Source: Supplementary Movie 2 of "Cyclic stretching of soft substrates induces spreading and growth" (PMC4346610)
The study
The authors grow primary mouse embryonic fibroblasts on fibronectin-coated arrays of soft PDMS pillars (500 nm diameter, 2 µm high, 1 µm centre to centre), stretch the array in a pneumatic device, and test how the stretching affects the cells and the forces they put on the pillars.

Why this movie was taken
It is part of the traction force measurements. The grey spots are pillar tips; for force measurements the paper stamps the tips with fluorescent fibronectin-Cy3 and takes each tip's deviation from its calculated array position as its displacement. The green arrows are presumably these displacement vectors. The white curve is not explained in the caption. Single panel, one region of an array, during the relaxation step after 50 s of stretch, from one cycle at 0.01 Hz (50 s stretched, 50 s relaxed); 5% is the stretch used for this regime in the paper. 1 frame per second, 6 frames; no clock is printed. The scale bar is 100 nm of displacement (arrow length), not image distance.

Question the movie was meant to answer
How are the pillars displaced when the stretch is released, in which directions, where, and how does this change over time?

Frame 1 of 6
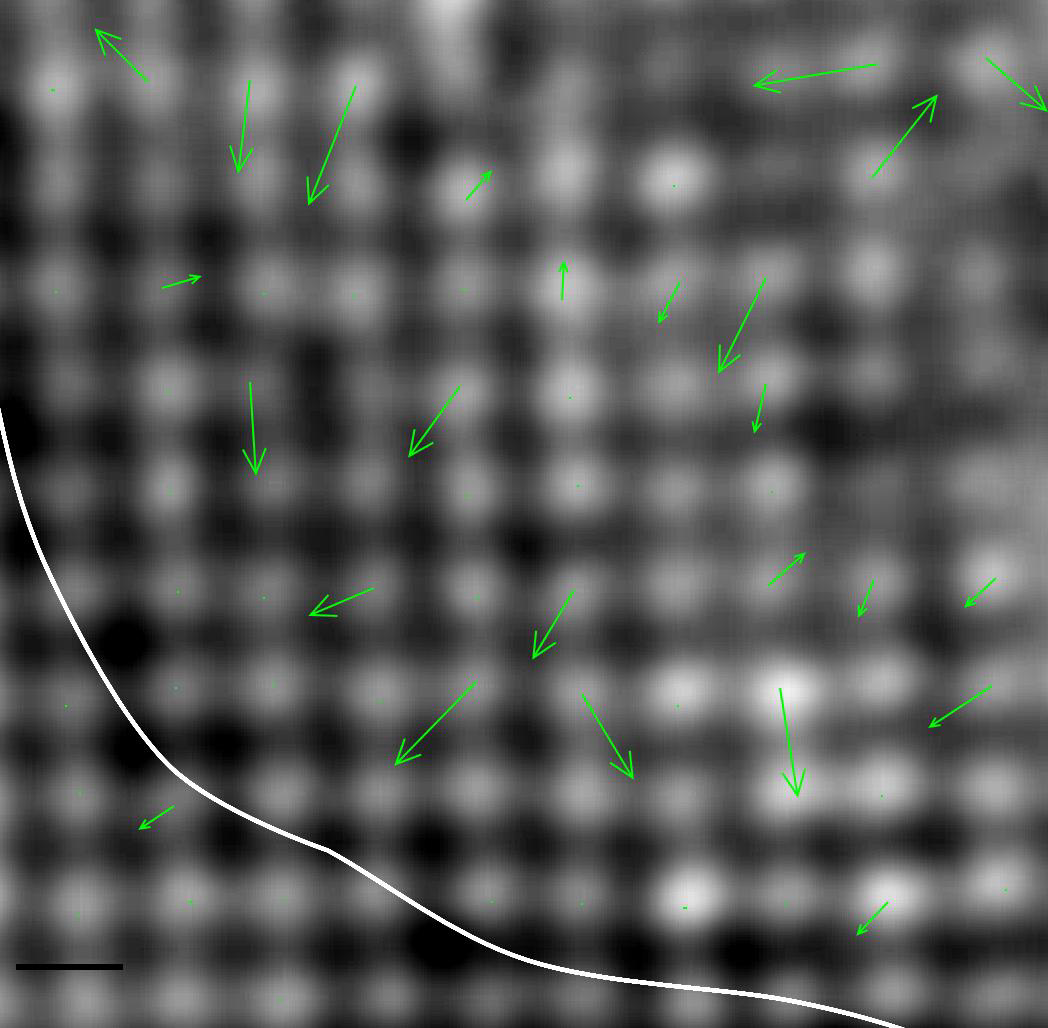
The system is a fibroblast gripping a bed of flexible posts. Integrins bind the fibronectin on the pillar tips and link it through adhesion proteins to actin, and myosin II pulls on that actin. Each soft pillar bends like a spring, so its tip displacement reports the local force. In other fibroblasts on pillars, traction is usually strongest near the edge and directed inward. Here the array has been held stretched for 50 s and is now being released, which tests how adhesions and cytoskeleton respond when the substrate shortens beneath them.

The white curve is probably the cell margin, with the cell on its upper-right side, because nearly all sizeable vectors lie there and pillars beyond it barely deviate. Under the presumed cell, deflections reach roughly 120 nm but are patchy: strongly bent pillars sit beside pillars near their array positions. Many vectors point toward the curve, which would be outward, while a few point back into the cell or sideways. That is not the simple inward pattern of steady contraction. The cell may be pushing or recoiling outward as the substrate shortens, but errors in the fitted array could add to the scatter, and one frame cannot separate these.

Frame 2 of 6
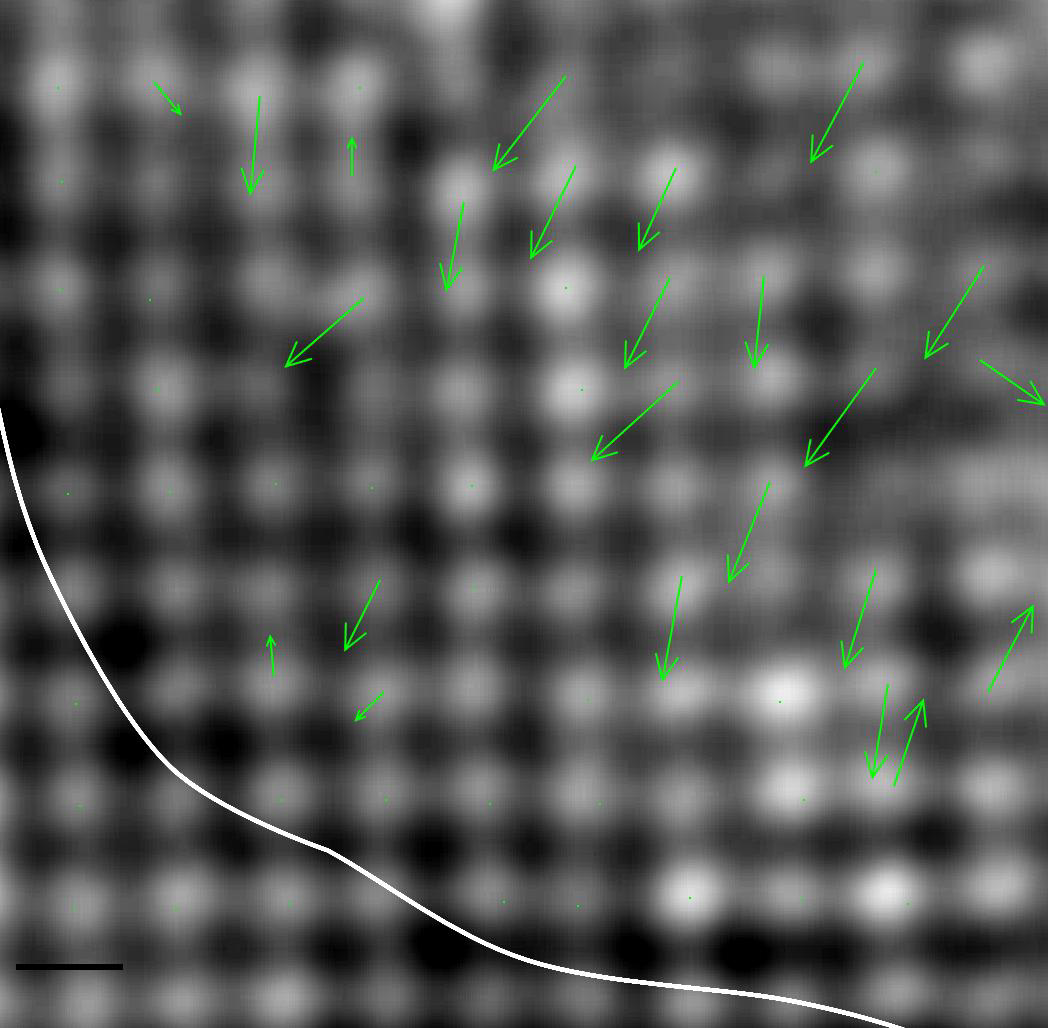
Within one second of the first frame, the scattered pillar deflections become largely coordinated. About four-fifths of the visible vectors, up from three-fifths, now point roughly toward the presumed margin, so if they report force, most loaded adhesions deflect their pillars outward. These pillars, bent by about 100 nm, form a broad field deeper under the cell. Several pillars nearer the margin that were bent before now sit close to their array positions. The few inward vectors lie on pillars that did not deflect inward before; one of these pillars has swung from outward to inward, and its tip visibly moves with it.

Steady inward myosin pulling does not predict this field. In other mouse fibroblasts, traction drops sharply at release of stretch (PMC6299284), so an actin network adapted to the stretched length may briefly push outward through linked adhesions. But pillar spacing does not shrink here, and where vectors change by about 100 nm the tips shift along that change by only about 10 nm on average. A whole-array offset is less likely, because pillars near and beyond the margin barely deviate, but a regional error in the array fit beneath the cell is at least as plausible as a push.

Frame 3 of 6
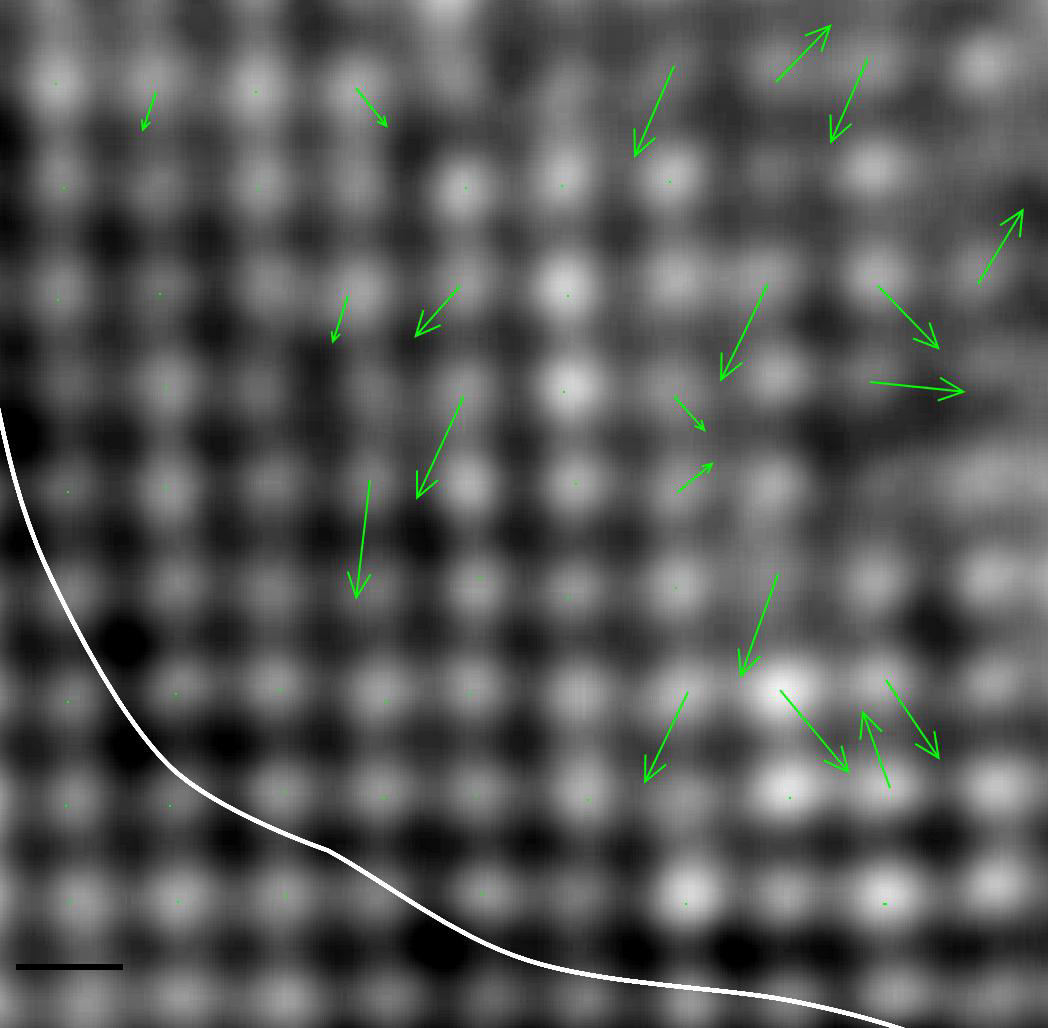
The coordinated outward deflection breaks up within a second. Fewer vectors are visible, and only about half still point closely toward the presumed margin. Many pillars across the middle of the field that were bent outward now lie near their array positions. Deeper under the presumed cell, others point inward or sideways, while two pillars closer to the margin gain outward deflections of about 100 nm. The last rows before the margin are almost unloaded.

If these changes are forces, the aligned outward load was brief and is being redistributed, possibly as actin slips or recoils locally and myosin tension returns unevenly. One second is short for dismantling whole adhesions, so altered loading of existing links is more plausible. It is also short for ordinary myosin pulling: in other fibroblasts on 500 nm pillars, local contractions move tips at about 2–3 nm/s (PMC9343699), far slower than these 100 nm changes.

The tips themselves shift little where vectors vanish or turn, so array-fit error may explain much of the change. A few pillars, including two deep ones deflected almost continuously since the first frame, keep pointing outward.

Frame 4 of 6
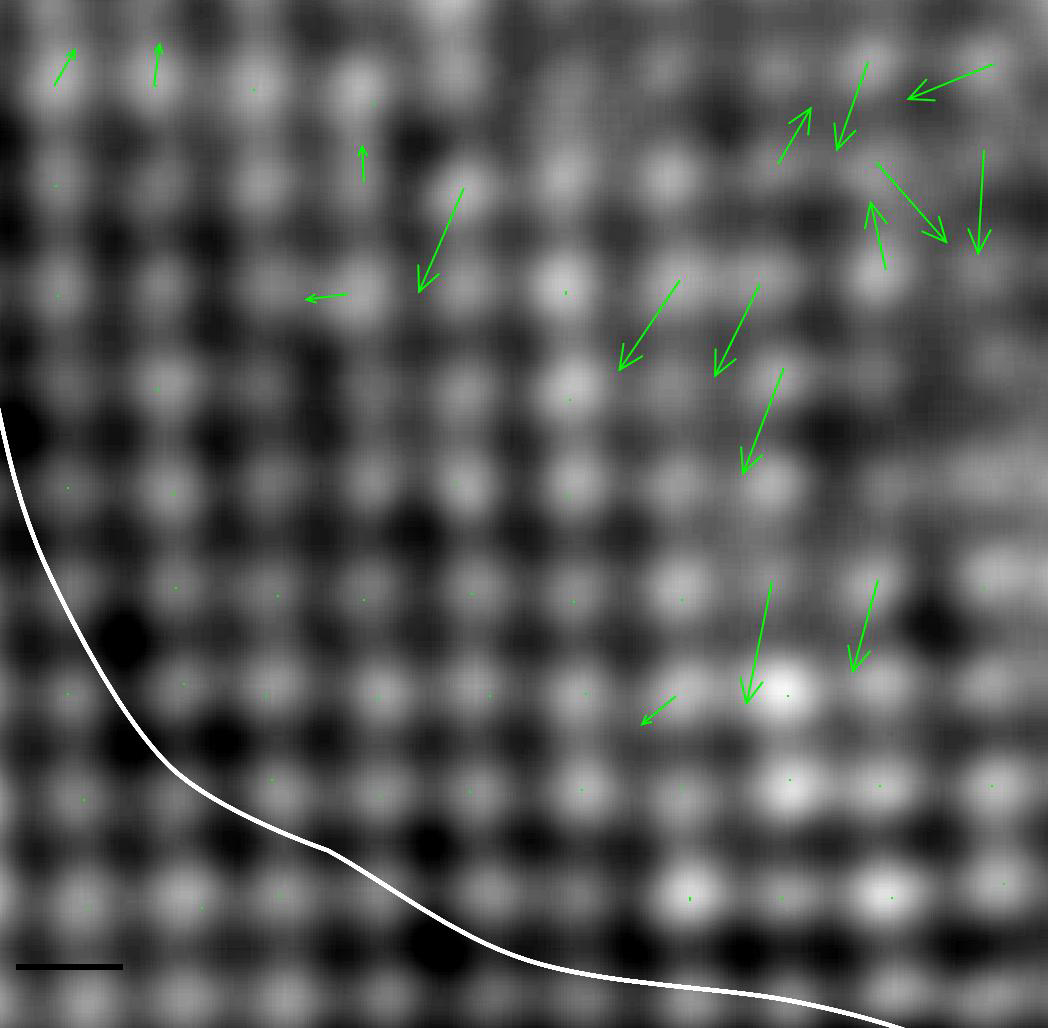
The pillars under the presumed cell keep exchanging load without regaining the earlier order. The share of vectors pointing toward the margin hardly changes, at just over half, and fewer are visible, now all about 3 µm or more inside the margin. Deeper in the cell, a cluster of three neighbouring pillars deflects outward by about 100 nm. One of these, and one pillar nearer the margin, have kept this direction since the previous frame. The sideways pull on neighbours nearer the margin is gone, while the deepest region still mixes opposing directions.

The two pillars that had just gained outward deflection near the margin return to their array positions, so load is not spreading steadily toward the edge. If real, this is probably an actin network passing load among existing adhesions. Myosin pulling is not restored as an organised inward pattern. But where vectors change by about 90 nm, the tips shift along that change by less than 20 nm on average, so array-fit error remains a strong alternative, especially for isolated changes.

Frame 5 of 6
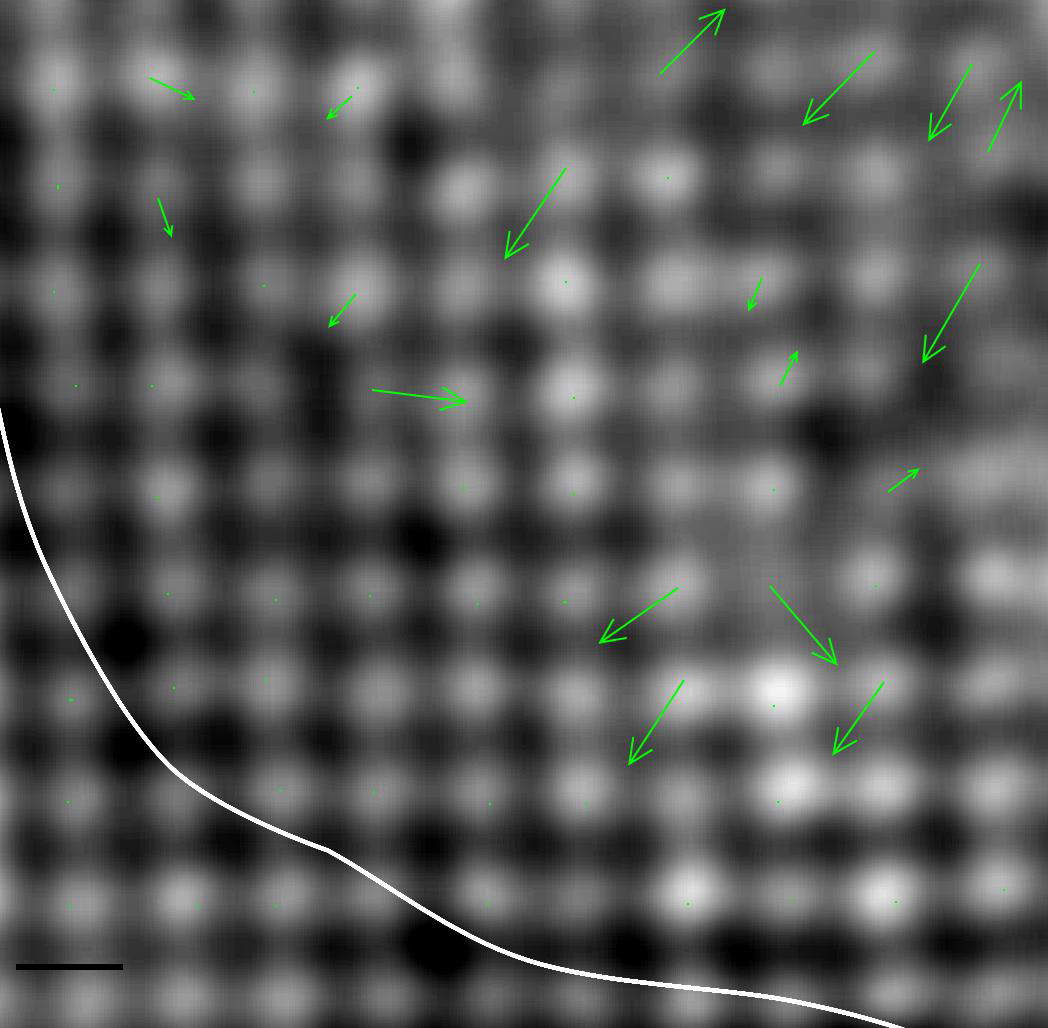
The presumed cell does not hold most of its outward load in place. Just over half of the visible vectors still point toward the margin, but largely on different pillars. The three-pillar cluster has come apart: one pillar returns to near its array position, one drops from about 100 to 35 nm, and one reverses to a small inward deflection. Closer to the margin, though still several rows inside it, a few pillars gain outward deflections of about 90 nm while a neighbour turns sideways. The outermost rows stay nearly unloaded.

Adhesions exchanging load through a recoiling actin network could do this, but true reversal of the third pillar requires a tip shift of about 140 nm, and its tip moves only about 10 nm. Its vector's starting point shifts instead, suggesting a change in calculated array position. Not every vector flickers: the pillar that drops to 35 nm has pointed outward in all five frames so far, and another deep pillar has done so in the last four. Sustained outward load is therefore possible at a few adhesions, while organised inward myosin traction has still not appeared.

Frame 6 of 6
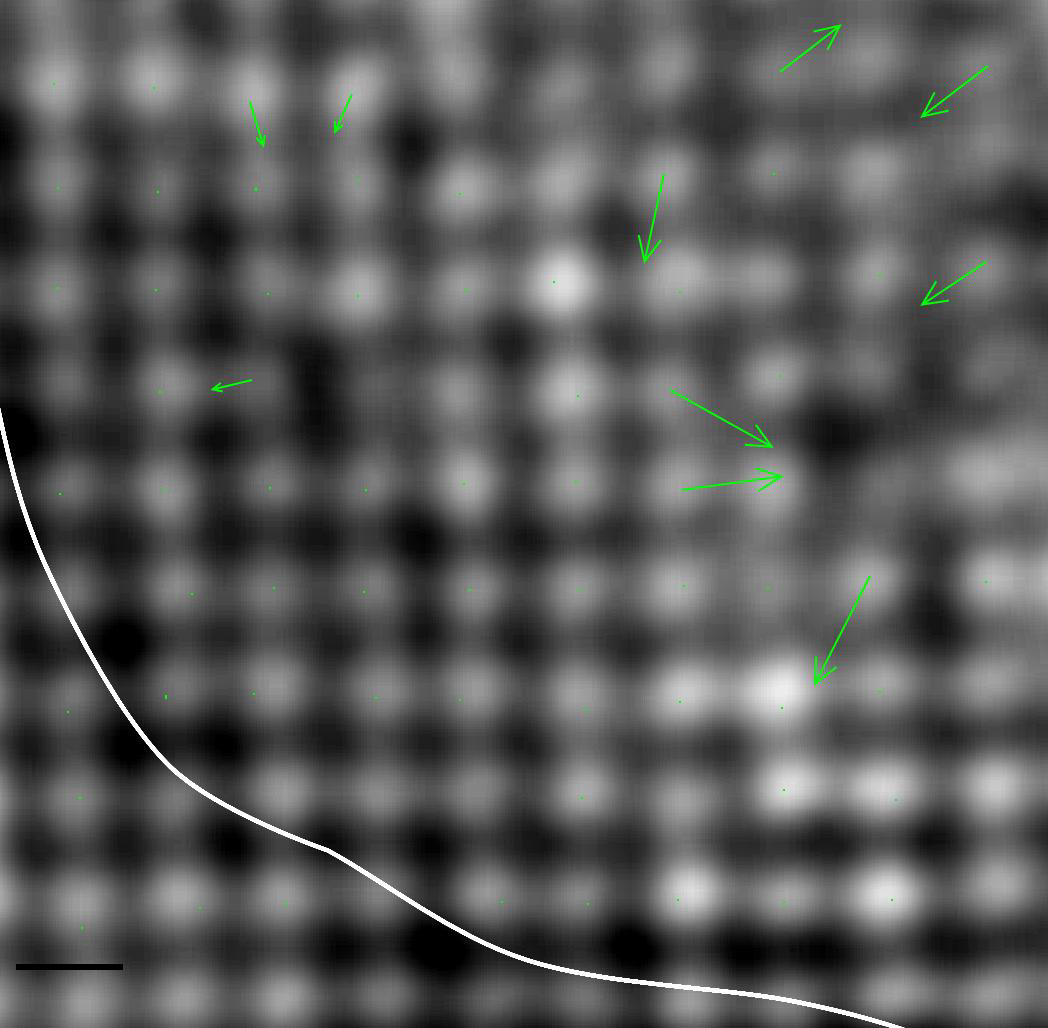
Fewer adhesions under the presumed cell now appear loaded: visible vectors fall from 18 to 10, and most pillars lie near their array positions. Even the two deep pillars that had kept pointing outward for several seconds lose their vectors. If real, load is draining away, possibly as the actin network slips, shortens or remodels. But the remaining deflections still reach about 115 nm, so the load has not simply faded everywhere. The outward group that had appeared nearer the margin is gone. Deeper in, one pillar returns to about 115 nm outward, a direction it also took at 0, 1 and 3 s, while two neighbours deflect about 100 nm sideways to inward.

Six of ten vectors still point outward. Three, of about 40 to 80 nm, keep that direction on the same pillars from the previous frame. The returning pillar's tip moves outward by about 60 nm, so at least part of its deflection looks real and intermittent, but most other changing pillars show little tip motion, which favours array-fit error there. Over these five seconds, the best-supported result is a fluctuating outward bias without organised inward myosin traction; an outward push remains unproven.

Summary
A fibroblast loads soft pillars through integrins bound to fibronectin. Actin and myosin II pull on these adhesions, and each pillar bends in proportion to force; at the 2.3 nN/µm the authors give for their soft pillars, 100 nm would mean about 0.23 nN. In other mouse fibroblasts, traction drops sharply at release of stretch (PMC6299284); an actin network adapted to the longer substrate might even be left compressed. The array's 5% shortening is not visible: pillar spacing stays constant to within about 0.3%, so it was probably complete before 0 s or removed by image processing.

At 0 s, loading under the presumed cell is patchy, with 25 visible deflections in mixed directions. At 1 s, about four-fifths align outward, toward the presumed margin, at about 100 nm. At 2 s this order breaks up, and through 5 s a weaker outward majority continues on changing pillars, apart from a few that keep their direction for several seconds. By 5 s only 10 deflections remain, some still near 115 nm. Organised inward traction never appears. Slip or remodelling of actin could explain this, but where vectors change by about 100 nm the tips move along that change by only about 10 nm on average, so array-fit error may contribute heavily.

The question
Partly answered. During the relaxation step, visible pillar displacements under the presumed cell are roughly 30–120 nm, in mixed directions with a bias toward the margin. The bias is clearest at 1 s (frame 2); before and after, about half to two-thirds of vectors point outward, without a clear second rise. Deflections are mainly deeper in the cell, while pillars near and beyond the margin barely deviate. Visible deflections fall from 25 to 10 between frames 1 and 6, but the largest do not shrink steadily. No vector shorter than about 30 nm is drawn, so apparently unloaded pillars may carry small loads. Whether cell forces cause the second-to-second changes remains unresolved, because there is no pre-release frame or separate cell-free control, and neither the identity of the margin nor the stretch axis is given.

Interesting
1. The presumed cell's loaded zone retreats from its margin. The nearest deflected pillar inside it lies 1.2–1.3 µm away at 0–1 s, 2.3 µm at 2 s and 3.7 µm at 5 s. Peripheral adhesions may lose tension first. Confidence is moderate for the pattern, low for the cause, since few pillars define it. Longer recordings with labelled paxillin and cell-free pillars would test it.

2. Some neighbouring pillars deflect toward each other, notably one pair about 1 µm apart at 1 s, a few micrometres inside the margin. Other fibroblasts on 500 nm pillars contract pairs by 50–60 nm each over about 30 s (PMC9343699). This pair appears at about 90 nm within one second, turns sideways at 2 s and is gone at 3 s, so an ordinary contractile unit is unlikely. Confidence is low. Labelled myosin, blebbistatin and faster imaging would test it.

3. Most vectors share one axis although the margin curves: the outward ones at 1 s are nearly parallel, and over the movie about 70% of all vectors, outward or inward, lie within 30° of one line (a third expected by chance). Stress fibres or the stretch axis could impose it; so could a regional fit error. Confidence is moderate to high for the alignment, low for its cause. Labelled actin, a rotated stretch axis and refitting to unloaded pillars would separate these.

